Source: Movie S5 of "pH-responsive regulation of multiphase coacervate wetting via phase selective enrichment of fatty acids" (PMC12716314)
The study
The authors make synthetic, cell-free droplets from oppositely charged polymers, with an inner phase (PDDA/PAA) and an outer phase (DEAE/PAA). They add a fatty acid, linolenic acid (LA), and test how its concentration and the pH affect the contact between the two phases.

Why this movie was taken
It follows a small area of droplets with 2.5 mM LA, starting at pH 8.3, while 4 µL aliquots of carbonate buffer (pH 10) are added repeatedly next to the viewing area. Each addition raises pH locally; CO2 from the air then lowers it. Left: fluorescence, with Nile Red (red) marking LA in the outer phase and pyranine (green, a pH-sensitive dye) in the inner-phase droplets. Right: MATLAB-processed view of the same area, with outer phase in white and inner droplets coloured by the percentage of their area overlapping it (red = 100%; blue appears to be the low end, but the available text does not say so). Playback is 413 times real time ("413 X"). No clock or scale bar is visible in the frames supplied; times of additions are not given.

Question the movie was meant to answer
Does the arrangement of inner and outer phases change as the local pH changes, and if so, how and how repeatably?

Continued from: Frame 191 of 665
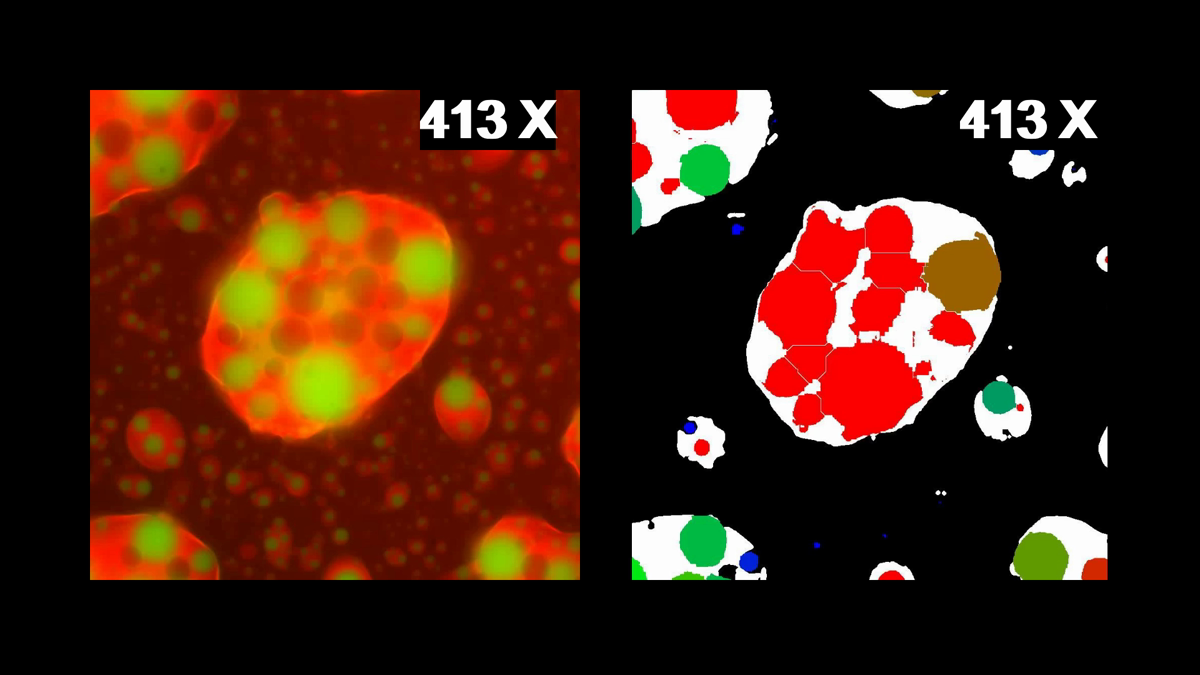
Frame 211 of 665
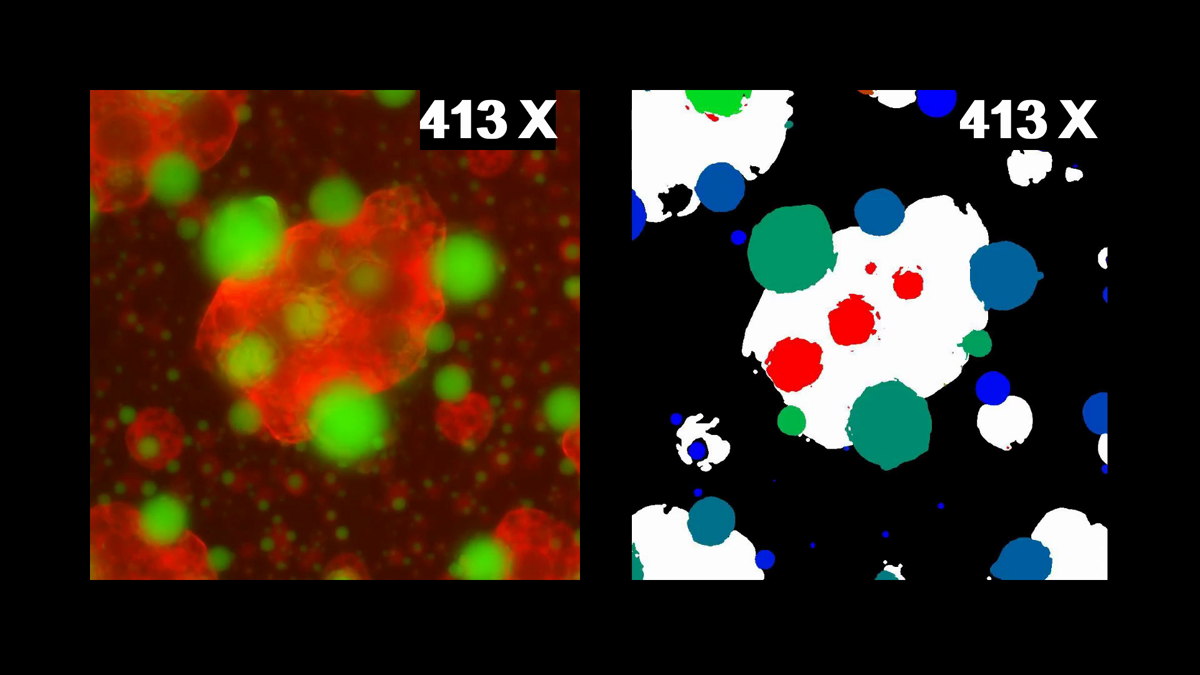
The system releases its inner phase for a third time, completing a second re-engulfment–release cycle. Little moves at first, with overlap slipping slightly in the right-flank droplet and the neighbouring pair. Then the ring droplets move outward within a few frames and sink to low overlap, while the pair separates. Bodies elsewhere follow together, as expected if another carbonate pulse deprotonates linolenic acid and raises the relative cost of the inner–outer interface.

The left-flank and upper-left inner droplets fuse into one larger sphere as they emerge, so cycling preserves the response but not every droplet's identity. Three inner droplets still score full overlap within the body.

The outer phase turns lobed and wrinkled, with fewer, larger pale-rimmed pockets; pockets are probably swelling or merging as the network loosens, though focus also changes. Nile Red again dims at release while pyranine does not fade comparably. That repeat hints at altered linolenic acid packing or dye partitioning, but an optical disturbance from buffer addition remains possible.

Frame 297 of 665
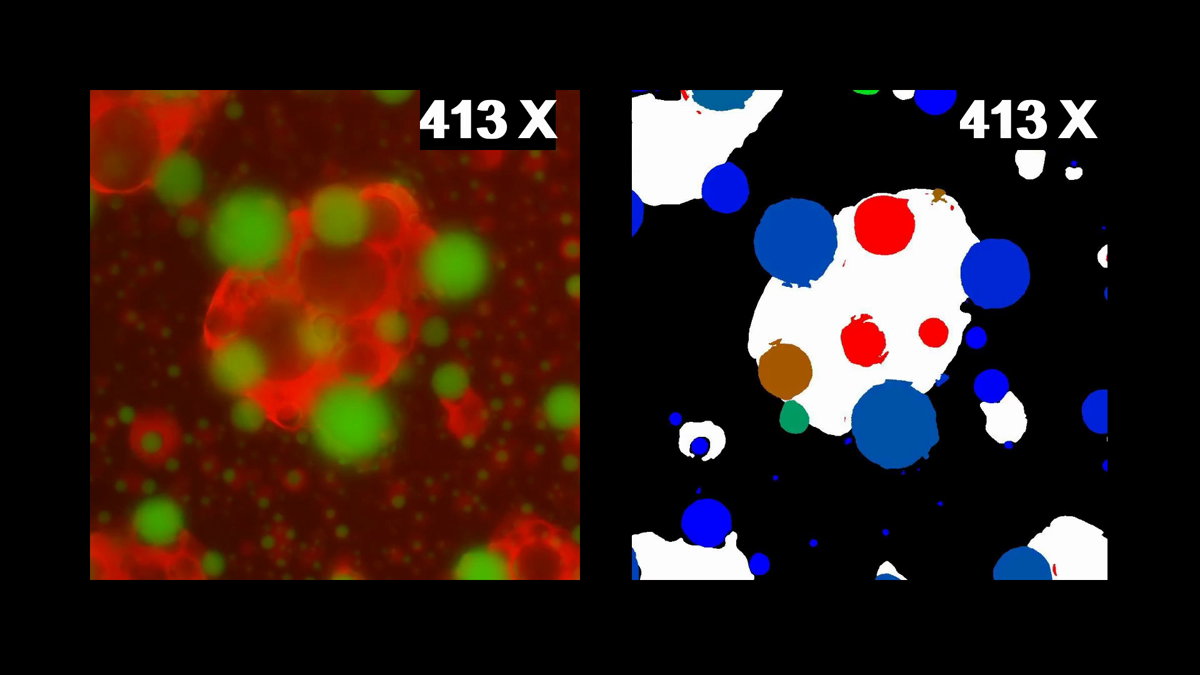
The system completes a third re-engulfment and then releases its inner phase a fourth time. Release first deepens to low overlap; the outer phase then spreads between the ring droplets, rounding the central body and nearly enclosing them. Later the large flank and lower droplets are pushed back out and settle at low overlap, and the neighbouring pair, which had drawn closer, parts again. CO2 acidification followed by another carbonate pulse would explain this reversal.

Not every droplet repeats its path. The upper inner droplet, previously expelled, stays at full overlap. It appears larger, and the embedded droplet it touched while engulfed is gone, so they probably fused; the product may be held in the outer phase or simply overlie it.

Large dark pockets persist through release, consistent with continuing coalescence of trapped dilute solution. Pyranine brightens only about a tenth at this release and ends dimmer than in the previous one, although a fresh pulse should raise pH, so its brightness is a poor guide to when buffer arrives; bleaching or focus probably contributes.

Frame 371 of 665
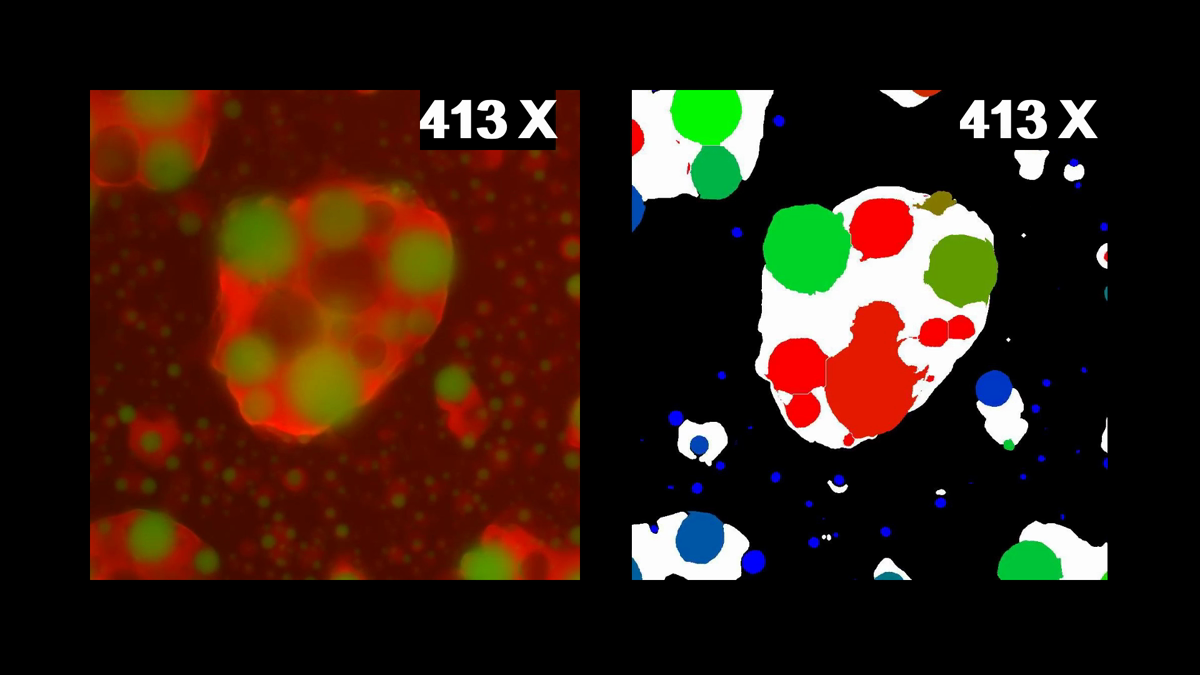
The system re-engulfs its inner phase for the fourth time: the outer liquid spreads around the expelled droplets and draws them into the central body, which becomes a smooth, closed teardrop. Overlap barely changes until about frame 310, climbs fastest to about frame 345, then slows toward a plateau. The right-flank droplet takes about three times as many frames as in the third return to go from about 10% to 60%. No abrupt brightening accompanies it, so this cycle shows more cleanly that return is gradual, as expected if CO2 slowly reprotonates linolenic acid.

Droplet size alone does not set the order. The large lower droplet climbs from low to nearly full overlap, while the large upper-left and right-flank ones reach only intermediate values; the small right-flank droplet goes fully in. Local contact geometry or film drainage probably sets each pace. The neighbouring pair hardly closes. The inner droplet of the lower-left body does sink in, although the map still scores it low because it misses part of the outer phase there.

The map joins the lower droplet to the central one, but fluorescence shows overlapping glow rather than clear fusion. Large dark pockets persist. Pyranine dims while Nile Red holds steady, consistent with acidification, though faster bleaching of pyranine could do the same.

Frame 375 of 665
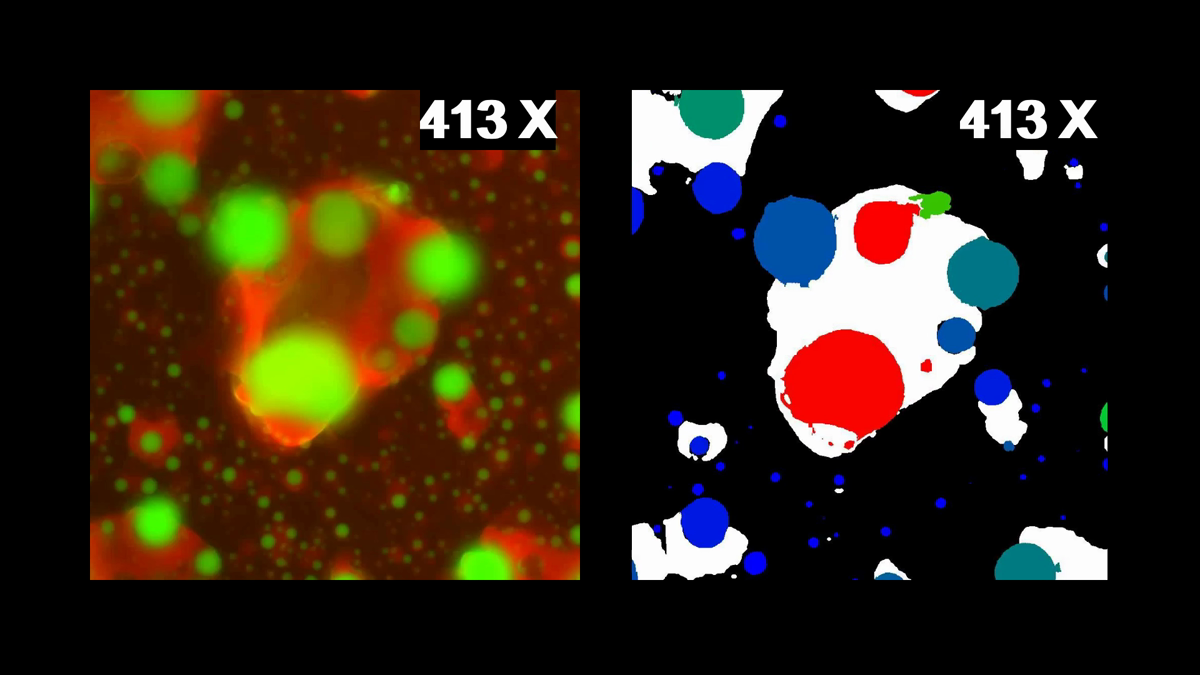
The system releases its inner phase for a fifth time, ending the fourth re-engulfment. Between one image and the next, the large upper-left and right-flank droplets bulge out of the central body; the right-flank one drops from about 70% to 20% overlap. Droplets in neighbouring bodies also move out, pointing to a shared tension change, probably another carbonate pulse.

Pyranine doubles at the same step, by nearly the same factor in dozens of free droplets and in the solution between them, while Nile Red hardly changes in the outer phase. So uniform a rise fits a longer exposure or higher gain for pyranine better than rising pH. Pyranine is also a weak reporter here: its pKa in other media is about 7.0–7.9 [PMC9032885], so most of it should already be deprotonated at pH 8.3, unless the polymers shift that value.

Release reshapes the inner population. The lower droplet and its left neighbours give way to one broad, oval body, probably freshly fused and not yet rounded, and the central inner droplet is no longer distinct; the oval stays at full overlap, perhaps partly by projection. Two small right-flank droplets likewise become one, now at low overlap. The separate dark pockets give way to one diffuse dim region, suggesting merging or drainage, though focus may contribute.

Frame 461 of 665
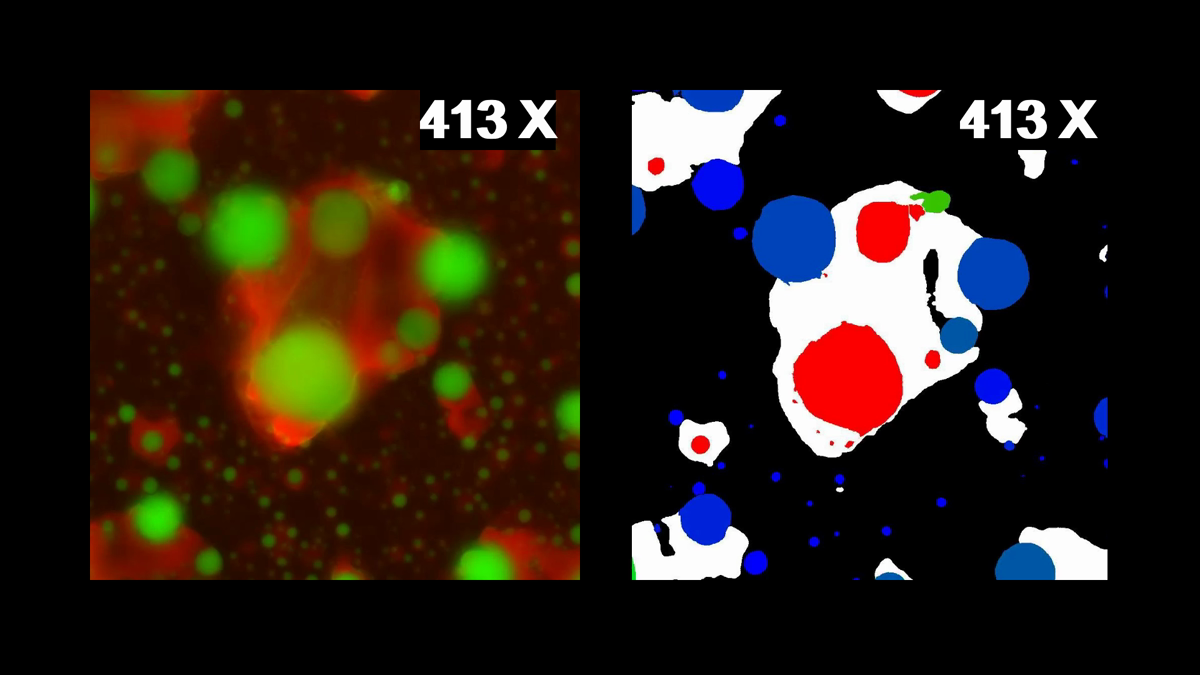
The system holds its fifth released state while the last shapes relax. The right-flank inner droplet edges further outward early on and its overlap falls, then it and the large upper-left droplet stay nearly still at low overlap. The neighbouring pair remains separate, so pH has probably not yet fallen far enough to favour engulfment.

The broad lower body draws in from an oval to a near-sphere early in the interval. This supports its being freshly fused, with surface tension rounding the liquid against viscous resistance. It stays at full overlap through a whole release plateau, so it is either still embedded or lies above or below the outer phase.

Pyranine dims gradually without any return movement, as in the second cycle's plateau. That fits CO2 acidifying the solution below a threshold response, but Nile Red also fades, so bleaching or optics may contribute. The slit appearing in the map is probably dim outer phase falling below threshold, and it also lowers the small flank droplet's final overlap.

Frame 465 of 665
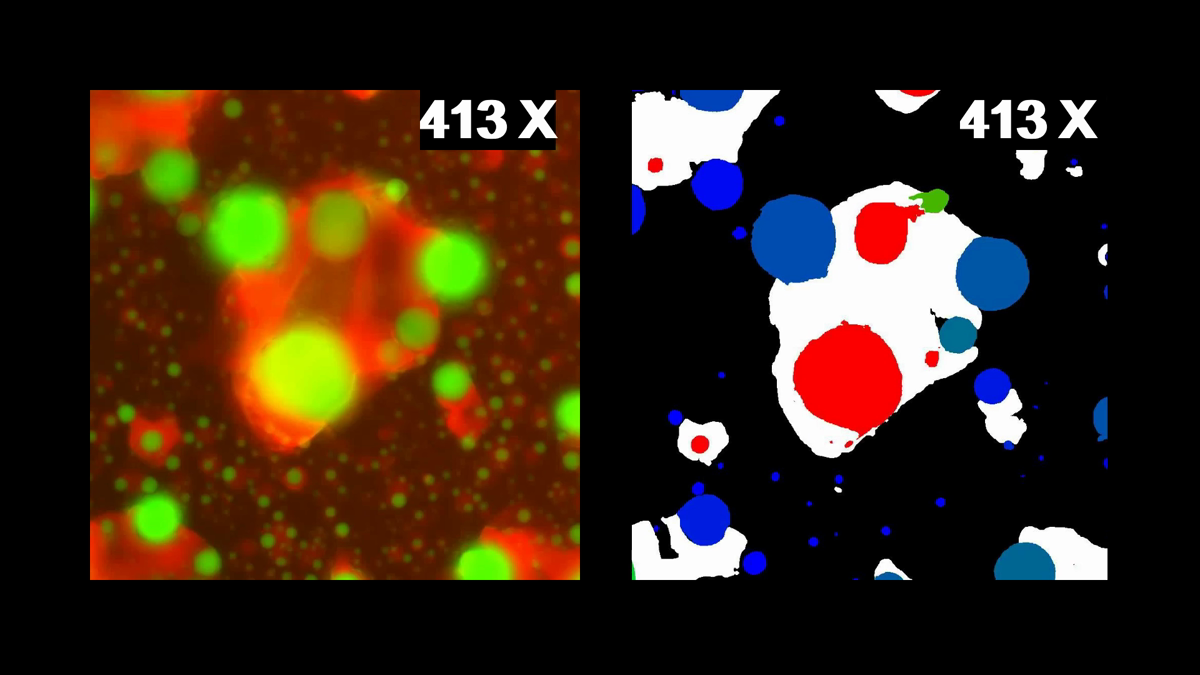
The system stays in its fifth released state. The large upper-left and right-flank inner droplets keep their positions at the edge of the central outer body, and the neighbouring inner–outer pair stays apart, so the tension balance has not visibly crossed back toward engulfment.

Pyranine and Nile Red both brighten by about half in a single step, along with the background between droplets, while the droplets hardly move. This points to an exposure change, possibly with a short recording gap, rather than a pH rise. The brightest pyranine droplets are now saturated, so further changes in them would be hidden.

The slight overlap gain in the right-flank droplets therefore probably reflects dim outer phase now passing the map's threshold, not renewed wetting. Most of the slit beside them fills at the same step, supporting the earlier reading that it was faint outer phase and not a real gap.

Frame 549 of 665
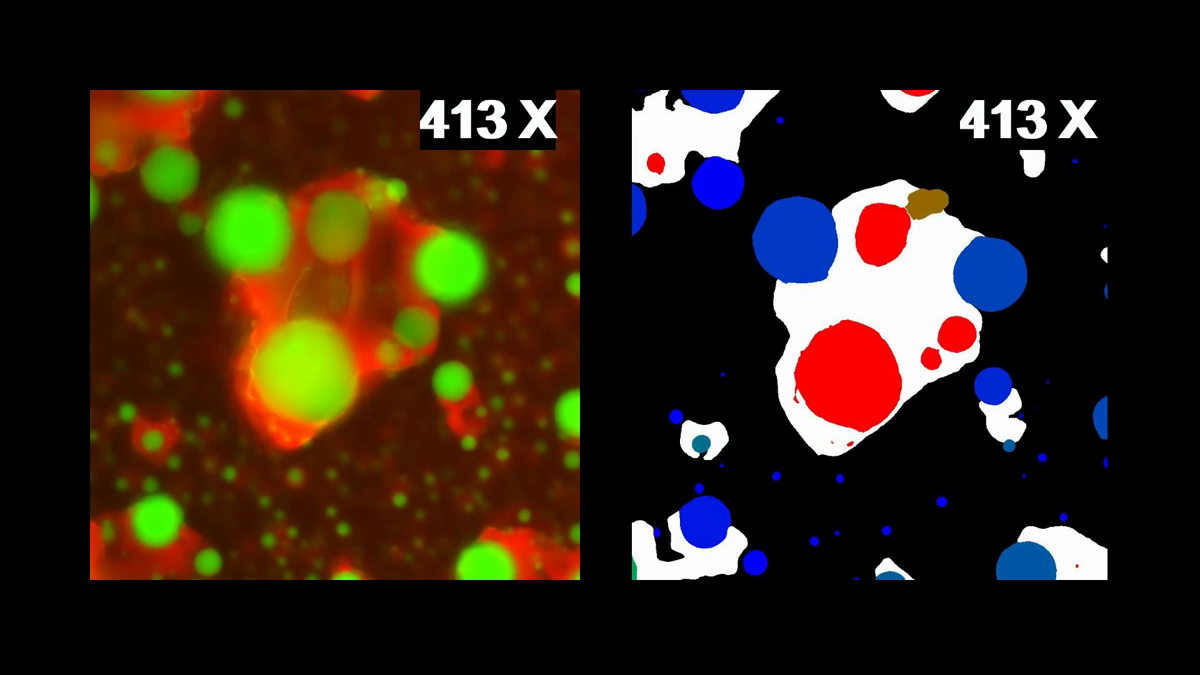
The system holds its longest released state so far, with no fifth re-engulfment yet. The large upper-left and right-flank inner droplets stay at the central body's edge and end at slightly lower overlap, while the neighbouring pair remains apart. Carbonate left from repeated additions could make CO2 slower to reach the engulfment threshold, although earlier plateaus did not lengthen steadily; an unmarked further addition could also explain the delay.

Nile Red brightens to a peak near frame 499, in the surrounding solution as well as the outer phase, then fades. The right-flank droplet's overlap rises to about 27% and falls back with it, but no droplet moves inward, so this is probably glow crossing the map's threshold rather than a brief return. The small flank droplet's jumps to full overlap and the lower-left droplet's fall are probably the same effect.

The outer phase pulls in slightly between the upper-left and large lower droplets, forming a shallow waist. A pale-rimmed oval sharpens inside it, so trapped dilute solution probably persists and did not fully drain. The brightest pyranine droplets are saturated throughout, so their apparent steadiness says nothing about pH.

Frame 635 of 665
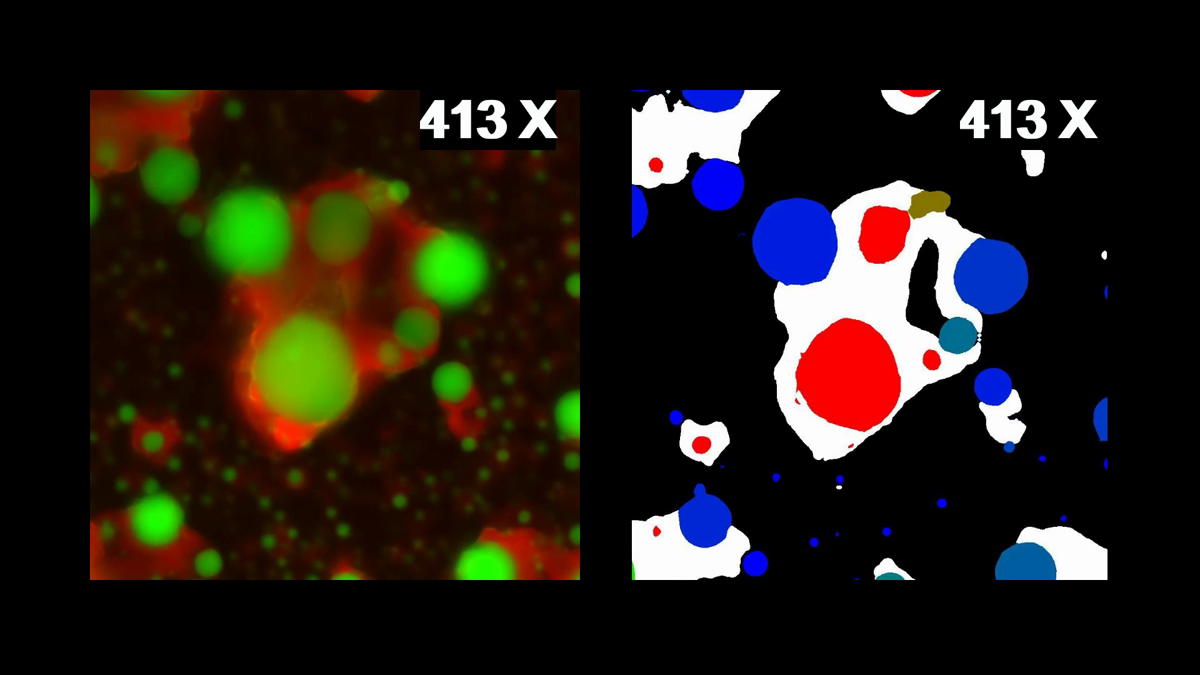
The system remains in its fifth released state, now more than twice as long in movie frames as the second release plateau, and no re-engulfment begins. The large upper-left and right-flank inner droplets hardly move at the central body's edge, and the neighbouring pair stays apart. Local pH has probably not fallen to the engulfment threshold, which fits carbonate buffer accumulating with each addition. A slow loss of responsiveness as the outer phase ages is also possible.

The large droplets' overlap slips steadily lower, perhaps through slight further dewetting, but fading outer-phase signal could produce the same trend without movement. The reopened slit and the small flank droplet's sudden fall are thresholding effects, because that droplet stays put. The small lower-left droplet's rise to full overlap is probably another, as a notch in its mapped rim closes.

Pyranine and Nile Red both dim, along with the background, so bleaching or optics could explain the loss as well as acidification.

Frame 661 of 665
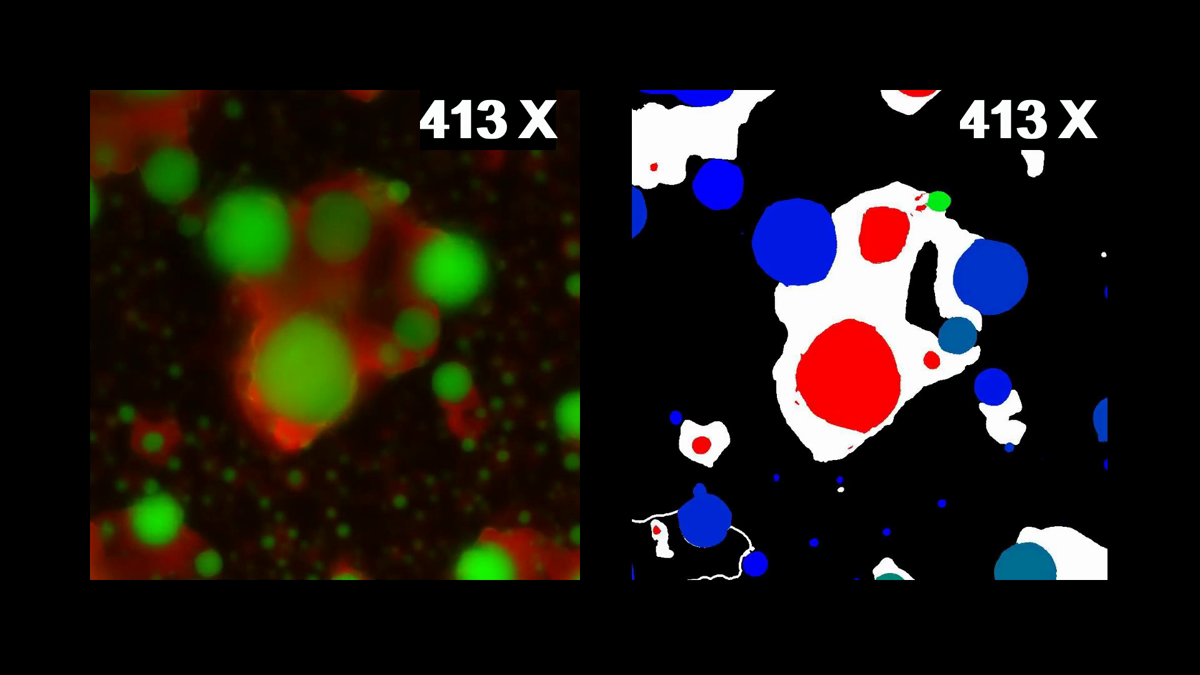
The system stays in its fifth released state as the movie nears its end. The large upper-left and right-flank inner droplets keep their seats at the edge of the central outer body, the neighbouring pair stays apart, and the large lower droplet neither escapes nor changes shape. The tension balance therefore still favours release, and the delayed return still fits buffer accumulation or loss of responsiveness; neither is tested here.

The lower-left outer body has not emptied. Its mapped interior flickers between filled and hollow while its Nile Red-marked liquid stays in place. The small flank droplet's slight overlap loss and the recoloured droplet at the body's upper end are probably similar segmentation effects, because neither droplet moves appreciably.

Across the movie, release and partial re-engulfment alternate repeatedly: five releases and four returns. The switching direction is repeatable, but fusion changes the droplet population between cycles, and this last release has not reversed.

